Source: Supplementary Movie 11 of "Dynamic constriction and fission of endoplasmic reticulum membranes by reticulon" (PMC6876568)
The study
The authors ask how reticulon, a membrane protein of the endoplasmic reticulum (ER), affects the shape and continuity of the ER network. They use Drosophila, cultured cells and purified protein in artificial lipid tubes.

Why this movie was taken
COS-7 cells have a spread-out tubular ER in which single branches can be followed live. The cell filmed overexpresses Drosophila reticulon (Rtnl1); the live imaging was described as done about 12 h after transfection, at 37 °C, by epifluorescence with a 150x objective. The ER marker is probably mCHERRY-KDEL, which fills the ER lumen, but it is not named for this movie. There is one small panel, shown in grey with contrast that appears inverted, so darker should mean more marker. The black strip on the right carries only the clock and scale bar. 10 frames per second, 151 frames, clock 0.0 to 15.0 s. Scale bar 2 µm. No control cell is shown.

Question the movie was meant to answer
How do the shape, position and continuity of an ER branch behave over several seconds in a cell with added Rtnl1?

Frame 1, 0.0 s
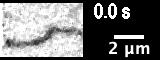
The subject is one branch of the peripheral ER in a COS-7 cell, a membrane tube whose lumen is continuous with the rest of the network. In cells generally, such tubes join at three-way junctions, are pulled along microtubules by motors, and are fused to one another by atlastin. Reticulons insert hairpins into the cytosolic leaflet of the tube membrane and favour high curvature. This cell carries extra Rtnl1, so the experiment asks whether a tube loaded with a curvature-promoting protein keeps its calibre, place and continuity, or narrows and perhaps breaks.

At the start, the branch runs unbroken for about 5 µm, so any constriction present has not visibly interrupted it. The marker, probably lumenal mCHERRY-KDEL, is uneven: stronger at one end and along the oblique middle stretch, weaker past the upper bend. If it is lumenal, that could mean the tube holds less volume there, but noise and focus could give similar differences. The tube's true diameter is probably below the optical limit, so intensity is a better guide to calibre than apparent width. Its S-shaped course suggests it is not simply pulled taut between two ends; attachments to microtubules or neighbouring organelles may hold the bends, though none are labelled.

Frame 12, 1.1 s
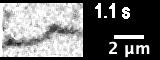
The branch stays in one piece through the first second, while its upper bend is drawn into a sharper peak. The bend rises by perhaps 0.1-0.2 µm, mostly after about 0.6 s, and the tube beyond it now slopes away, whereas both ends of the visible stretch barely move. A local pull fits this, perhaps from a motor or a moving organelle attached at the bend, but thermal bending of a slack tube could produce a shift this small.

Marker also becomes denser at the bend by 0.9 s and remains so at 1.1 s, while the oblique stretch beside it looks fainter. If the marker is lumenal, content may have shifted into a slightly wider segment; a fold or a change in focus would look similar. Elsewhere the strong patches change place from frame to frame, which weakens my earlier reading of the uneven signal as lasting differences in calibre. No constriction has persisted and no break has appeared.

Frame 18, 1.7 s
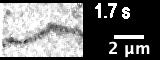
The ER branch stays continuous while its oblique middle stretch is carried sideways, so the lower bend migrates toward the near end. From 1.4 s the stretch moves in the same direction in every frame, by roughly 0.25 µm by 1.7 s, and the lower bend shifts about 0.8 µm along the branch. The upper bend rises by less than 0.1 µm. Movement this steady fits a pull on the middle stretch, from a motor, a moving organelle or tension taking up slack, better than random bending, although none of these is labelled and the displacement is still small.

The upper bend keeps the extra marker it gained in the first second, so if the marker is lumenal, a slightly wider segment may persist there. A pale spot near the lower bend at 1.3 s is filled at 1.4 s and reappears at 1.5 s. Spots that come and go in single frames are no larger than the noise seen all along the branch, so they are not evidence of narrowing or of a break.

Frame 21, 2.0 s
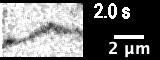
The ER branch remains continuous as its oblique stretch keeps moving the way it was, so the lower bend becomes shallower and stays displaced toward the near end. The middle of the stretch moves a further 0.2 µm or so between 1.8 and 2.0 s, and the dip flattens from about 0.4 to 0.25 µm deep without vanishing. The upper bend shifts about 0.2 µm toward the near end as well. Since 1.4 s the stretch has travelled at roughly 0.7 µm/s in one direction, which suggests a directed rearrangement, such as a pull or slack being drawn in. In Vero cells most established ER tubules fluctuate thermally and a minority are driven (PMC8355327), so a chance excursion cannot be dismissed.

The lower bend was therefore probably not a firm attachment. By 2.0 s, marker is concentrated near the end of the visible stretch, and the neighbouring segment, the step by the lower bend, looks thin and faint. If the marker is lumenal, that segment may be narrowing, but this is clear in only one frame, so focus or noise remains possible.

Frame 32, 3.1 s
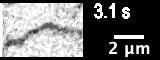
The ER branch settles into its new course: the oblique stretch comes to rest by about 2.3 s and stays there, while the lower bend remains near its displaced position. The dip stays about 0.25 µm deep with variations of only a few hundredths of a micrometre, so the shift since 1.4 s was a lasting change of shape. Only the foot of the oblique stretch still climbs, by about 0.2 µm by 3.1 s, which sharpens the step beside the lower bend. Small flexing about a steady position fits a tube fluctuating thermally between places where it is held, though what holds it is not visible.

The thinning seen at the step at 2.0 s was not just one noisy frame. Averaged over this interval the step carries about three quarters of the marker it had in the first second, while the oblique stretch above it has lost none. Loss confined to one segment argues against bleaching or a general change of focus. If the marker is lumenal, the tube may have narrowed here as it was drawn into a new shape. No break is visible, and brief pale spots elsewhere fill within a frame.

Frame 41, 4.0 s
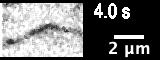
The ER branch stays connected while its step beside the lower bend grows thinner. Averaged over 3.5-4.0 s the step carries about 60% of its marker in the first second, compared with about three quarters over the preceding second, whereas the near end and the oblique stretch on either side keep theirs. A deficit held at one site over many frames is unlikely to be noise, and the intact neighbours argue against bleaching. If the marker is lumenal, a cross-section of 60% would mean a radius reduced by about a fifth. Constriction is the simplest reading, though a local tilt out of focus could add to it. In U2OS cells strongly overexpressing another reticulon, Rtn4a, tubules often lost a lumenal protein, as if too narrow to hold it (PMC5021524), so added Rtnl1 is a plausible contributor here, but not a demonstrated one.

The lower bend opens slightly, by about 0.1 µm between 3.2 and 3.9 s, and the upper bend stays near its place, so the thinning proceeds without much movement. Pale gaps beyond the upper bend last only a frame or so and do not mark a second constriction.

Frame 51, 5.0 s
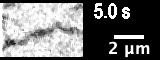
The ER branch stays connected overall while its upper bend travels about 0.5 µm toward the far end, nearly all of it between 4.5 and 4.9 s. The oblique stretch behind it sinks by roughly 0.25 µm, so the upper bend is not held at a fixed site. A motor-driven or organelle-linked attachment could slide at about this speed, near 1 µm/s, but a bend passing along a slack tube would look the same.

The step by the lower bend is at its faintest yet from 3.9 to 4.2 s, below half of its early marker, and then regains part of it, to about 70% for the rest of the second. This partial recovery suggests a narrow tube that can still refill, if the marker is lumenal. It does not return to its first calibre, so the narrowing is not simply a passing flicker. At 5.0 s the tube is also pale just before the shifted bend, where the branch now kinks. Thin segments may be arising where the tube bends, with or without Rtnl1's help, but that second one rests on a frame or two. Pale gaps beyond the bend at 4.2 and 4.7 s refill at once and fit noise.

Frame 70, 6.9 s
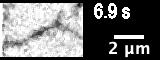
The ER branch appears to send out a side tubule from its upper bend, turning the bend into a probable three-way junction. The bend first sharpens into a peak at 5.1 s and a stub of about 0.4 µm stands there until 5.8 s. It then lengthens steadily, to roughly 0.5 µm at 6.0 s and 0.9 µm by 6.9 s, at about 0.5 µm/s. Steady extension fits a motor or a moving organelle pulling membrane out, although an existing tubule tilting into focus would look similar. With a stub rooted there, an attachment at the bend is more likely than a bend simply sliding along a slack tube.

From 5.2 to 5.4 s the oblique stretch ends bluntly just before the junction, offset from it by about 0.35 µm and joined only by a pale neck, which is filled by 5.6 s. The stretch itself holds more marker than before through 5.9 s. If the marker is lumenal, content may have backed up behind the pinched neck. The lower step stays at about 60-65% of its early marker. The far arm dims gradually and its outer end sinks about 0.3 µm; it may be narrowing as membrane is drawn toward the junction, but defocus could also dim it. No lasting break is visible.

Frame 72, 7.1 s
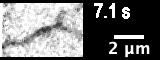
The ER branch keeps its probable three-way junction, and in these two tenths of a second the system does not change measurably. The side tubule stays about 0.9 µm long with its base in the same place, so it is neither growing fast nor withdrawing. Its persistence supports a real junction, though not whether it was newly pulled out or already there.

The dense stretch on the oblique tube seems to lie nearer the junction at 7.1 s than at 6.9 s, but this rests on one frame and is comparable to the changes seen from frame to frame, so a swelling travelling along the tube is not shown. The same holds for the faint step by the lower bend, which keeps roughly 60% of its early marker, and for a brief gap just past the junction. The outer far arm remains dim, continuing its gradual fading. It may be narrowing or leaving focus; no lasting break is shown.

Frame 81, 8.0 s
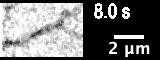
The side tubule reaches a neighbouring ER element and appears to join it. Up to 7.4 s a clear gap separates them; at 7.5 s marker first forms a path from the junction along the tubule to the neighbour, and the path is denser by 7.8 s, with a compact spot near the old tip. It is still present at 8.0 s in averaged frames, although patchy in single ones, so the contact has lasted about half a second. In other cells atlastin tethers and fuses such contacts (PMC5021524). A tether or two overlapping tubes would look the same here, so fusion is not shown. The junction is now pulled toward the far end and the tubule leans that way, as expected if the new link carries tension.

Meanwhile the lower step thins further, to about half of its early marker at 7.5-8.0 s, while the oblique stretch beyond it holds its own. If the marker is lumenal, the constriction is deepening at its old site. The far arm is dimmer too, at little more than half its first level, but can be traced as a thin line, so it has not been lost.

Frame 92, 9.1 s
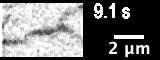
The side tubule now seems joined to the neighbouring ER: marker runs from the junction to that element throughout the interval, with no lasting gap since the contact formed. A link held for well over a second makes a passing touch unlikely, but a tether or overlapping tubes still fit. Meanwhile the junction's arms spread into a more open Y as the oblique tube lies flatter, as expected if tension is being shared among three arms.

Marker gathers in the part of the oblique tube nearest the junction at 8.5-8.9 s, by about a third, while the part next to the lower step loses some. If it is lumenal, content may be moving away from the constriction and swelling the tube ahead of it. The swelling is still largely there at 9.1 s. The lower step stays at about half of its early marker, so its alternation between pale and linked in single frames is what noise would do to a signal this weak. At 9.1 s its two sides are offset by about 0.4 µm and the link is barely visible, but a steep, very narrow tube could lie below detection in one frame, so a break is not established.

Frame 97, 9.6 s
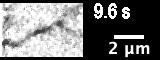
The ER branch's lower step becomes fainter still, although a thin link can be picked out at the end of the interval. Averaged over 9.2-9.6 s it carries about 40% of its early marker, and its weakest point about a third. It is palest at 9.3-9.4 s and shows faint marker at 9.5-9.6 s, when the oblique tube again runs into the near stretch, which dips into a rounded bend. If the marker is lumenal, a very narrow but intact tube explains this more simply than breakage and refusion. There is no convincing recovery of calibre.

The junction shifts roughly 0.3 µm, mainly upward and slightly back, and the oblique tube steepens with it. That fits a changed balance of pull among its arms, with the side tubule a likely contributor, since marker still runs along it to the neighbouring ER. The far arm is now very faint, less than half of its first level. If it is narrowing rather than leaving focus, membrane or content may be drawn from it as the other arms are pulled.

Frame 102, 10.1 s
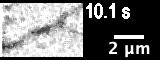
The ER branch now runs in a fairly straight line from its near end through the junction and into the side tubule, which remains linked to the neighbouring ER. The rounded bend near the near end straightens by 9.9 s as that end sinks roughly 0.2 µm, which fits tension along this path or another fluctuation of the tube.

The lower step stays at about 40% of its early marker. It looks empty over about 0.9 µm at 9.7 s, bridged at 9.9 s, pale at 10.0 s and faintly linked at 10.1 s, changes that come from one frame to the next and fit a weak signal near the detection limit. If the marker is lumenal, a tube that remains intact but very narrow explains this better than repeated breakage and refusion. The dense oblique stretch beyond it has not dimmed, so the loss belongs to the step itself. The far arm is at its faintest, with only a thin outer piece clear at 10.1 s; its connection to the junction is unclear.

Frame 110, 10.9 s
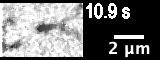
The ER branch appears to break at its lower step at about 10.9 s: the oblique segment pulls back toward the junction as a compact body with a blunt, rounded end. Faint marker still crosses the step up to 10.6 s, weakens at 10.7-10.8 s, when its thinnest point holds about a quarter of its early marker, and falls to background at 10.9 s. In that same tenth of a second the segment's end jumps about 0.3 µm and the segment swings nearly level, leaving roughly 1.3 µm without a link. Recoil after a tense tube is cut would look like this. The near stretch barely moves, so the recoil is one-sided. The site is the one that has been losing marker for several seconds, so gradual constriction ending in scission is the simplest account, although a stretched thread too narrow for the marker remains possible.

The neck before the junction also thins at 10.4-10.7 s, leaving the segment as a swelling between two narrow places, but this neck is filled by 10.9 s as the segment moves in. The side tubule keeps its link, and the far arm again runs from the junction. Added Rtnl1 may promote the narrowing, but one cell cannot show that.

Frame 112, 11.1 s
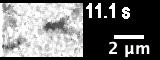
The ER segment keeps retracting into its junction, which strengthens the case that the branch has broken at the lower step. Its blunt end moves about 0.5 µm in 0.2 s, in the same direction in both frames, and the length from that end to the junction shortens from roughly 1.9 to 1.4 µm. Earlier flickers came and went in place; this steady shortening better fits a severed tube recoiling under membrane tension. By 11.1 s the neck has disappeared into a thick, dense junction with two short arms. If the marker is lumenal, the collapsing tube may be emptying its contents there.

The near stretch does not recoil: its tip reaches about 0.3 µm farther toward the gap, first faintly, then more densely. This could be an unbroken thread refilling or a stump extending, so a link too thin to detect is still possible. The gap remains about 1.4 µm. Added Rtnl1 may have favoured scission, but its role is inferred.

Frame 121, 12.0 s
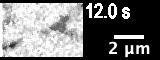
The retracted ER segment is being absorbed into its junction, which relaxes from an elongated stump into a compact, three-cornered body. Its tip recedes only about 0.4 µm in 0.9 s, after roughly 0.5 µm in 0.2 s. Fast recoil followed by slowing fits a severed tube running out of length as its tension is released. By 11.6-11.8 s the body has inward-curving sides drawn into two arms, as expected when membrane flows into a junction still pulled by the rest of the network. The body keeps its marker as it shortens, so membrane and any lumenal content have gathered there rather than leaked away. The far arm, very faint before the break, regains marker by 11.5-12.0 s; some content may be passing into it, or it may be back in focus.

The near stretch lengthens until 11.2 s, then shortens and fluctuates, so its advance was not sustained extension. The dense ends are now about 2 µm apart. From about 11.6 s a faint patch extends roughly 0.5 µm beyond the stump tip and slightly below its axis. It could be a thin remnant, a new tubule or ER just out of focus. Between this patch and the near stretch there is no detectable marker, which strengthens the case for a break.

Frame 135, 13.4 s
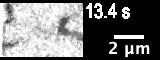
The bulk of the retracted stump is now absorbed, so what was a Y-shaped ER junction becomes a dense curved tube with two clear arms. The remaining point draws in by about 0.4 µm by 12.5 s, then stays nearly still to 13.4 s, as expected once a severed arm's membrane has merged with the tube and its tension has been released. The two arms keep their curve and the lower one is clearer by 13.4 s, so this part probably remains connected to the network.

The retraction may not be complete. When frames are averaged, a faint process about 1.2 µm long runs from the lower part of the curved tube into the gap. It carries roughly a third of the marker of the original tube and holds its place across the interval. It could be a thin remnant of the severed arm, a new tubule or ER slightly out of focus. It stops short of the near stump, and the last 1.4 µm or so shows no marker above background, so a thread bridging the gap would have to be far fainter than the step was just before the break. The near stump fluctuates without a net advance. Above it, another ER element becomes visible from 12.7 s and extends to about 1.3 µm by 13.4 s; it may be growing or coming into focus, and a join to the stump is unclear.

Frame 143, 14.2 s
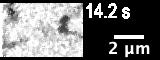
The break in the ER branch has not closed about 3 s after it appeared, and the remaining curved tube has settled into two dense lobes joined by a narrower waist. The waist holds roughly two thirds of the marker of the lobes. It looks evened out at 13.5 and 14.1 s and deeper at 13.7-13.8 s, but these differences are no larger than frame-to-frame noise, so a waist that opens and closes is not shown. Each lobe sits at the base of an arm, where membrane from the retracted stump could collect. Added Rtnl1 could favour the waist, but simple gathering at the arm bases would give the same shape. The waist keeps its marker, so it is not a second break.

The faint process reaching from the curved tube into the gap persists and is clearer at 13.6-14.2 s, extending a little over 1 µm. It remains separated from the near stump by a stretch without detectable marker. A lasting thin remnant, a new tubule and out-of-focus ER all still fit. The near stump seems to reach about 1.7 µm at 14.2 s, but its far part is very faint and one frame cannot show regrowth. The ER element above it stays without a clear join.

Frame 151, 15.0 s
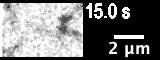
The ER branch ends the movie still interrupted, about 4 s after the apparent break, with its dense ends about 2.5 µm apart. The near stump's reach at 14.2 s was not regrowth: by 14.3 s its clear length is about 1.2 µm, and it then sinks by roughly 0.4 µm and tilts more steeply, like a loosely held end. The curved tube keeps its two lobes and waist, and its two arms still lead into the surrounding network.

The faint process from the curved tube is present to the end, just over 1 µm long and about a third as strong as the original tube. Having lasted some 3 s in one place it is not noise, so the gap is not wholly empty of ER. It could be a thin remnant of the severed arm, a new tubule or ER out of focus. It stops short of the near stump, and the stretch between them shows no detectable marker. A thread too narrow for the marker is still conceivable, but the recoil is hard to explain if the tube stayed intact. Progressive thinning at one site, sudden recoil and non-closure favour scission; Rtnl1's role would need a control cell. In other mammalian cells, fission in the middle of an ER tubule is rare (PMC5021524).

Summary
The peripheral ER is a network of narrow membrane tubes held under tension between junctions, and reticulons favour their high curvature. In this Rtnl1-overexpressing COS-7 cell, one branch ran unbroken for about 5 µm at 0.0 s. Between about 1.4 and 2.2 s its oblique middle stretch was carried more than 0.5 µm sideways into a lasting new course. From then on the step beside the lower bend lost marker: about three quarters of its early level at 3 s, 60% at 4-7 s, half at 8 s, 40% at 9-10 s. The dense stretch above it did not dim. The upper bend travelled about 0.5 µm by 5.0 s, a side tubule grew there from about 5.1 s, and from 7.5 s it stayed linked to a neighbouring ER element. Marker crossing the step fell to background at 10.9 s, just as the oblique segment jumped back. It retracted about 0.9 µm by 11.1 s, then slowed, and its bulk merged into a curved, two-armed tube. The near stump stayed behind. The dense ends were about 2.5 µm apart at 15.0 s, with a faint process about 1 µm long reaching part-way from the curved tube. Progressive local thinning, scission and recoil explain this best.

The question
The movie answers most of it. The branch changes shape and place within tenths of a second, thins at one site over about 9 s, and then loses continuity: compare averages around 0.5, 4, 8 and 10.5 s with 11.1 and 15.0 s. Pale spots in single frames are mostly noise; the steady decline of the step is not, since its neighbours held their marker. The coincidence of marker loss and recoil at 10.9 s, and 4 s without closure, make scission likely. A thread too narrow for the marker is not excluded, and the faint process in the gap is unidentified. The marker is not confirmed as lumenal. With one branch and no control cell, the movie cannot show that added Rtnl1 caused the thinning or the break. Two companion clips of the same condition also show branches breaking and retracting, but neither is a control.

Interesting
First, the break came at a site that had been thinning for seconds beside a stretch that kept or gained marker. Rtnl1 might gather there and squeeze content aside. Rtn4a overexpression leaves tubules depleted of a lumenal protein and fragments the ER (PMC5021524). I am confident of the decline but unsure of the mechanism. Tagged Rtnl1 imaged with separate lumenal and membrane markers, beside control cells, would test it.

Second, the step thinned further after the side tubule linked to its neighbour at 7.5 s, and the path was nearly straight at 10.1 s. Pull from the new arm may have added the tension that severed a weakened tube, but thinning began well before, so it cannot be the sole cause. My confidence is low. Labelling microtubules, acutely depolymerising them, or cutting side arms with a laser would test it.

Third, recoil was one-sided, at nearly 3 µm/s, and left a faint process behind the merged stump. The near stump may be anchored or under less tension, and the process may be a remnant tube. I am fairly sure of the asymmetry, not its cause. Laser-cutting control tubes, with a membrane marker and labelled contact sites, would test both ideas.

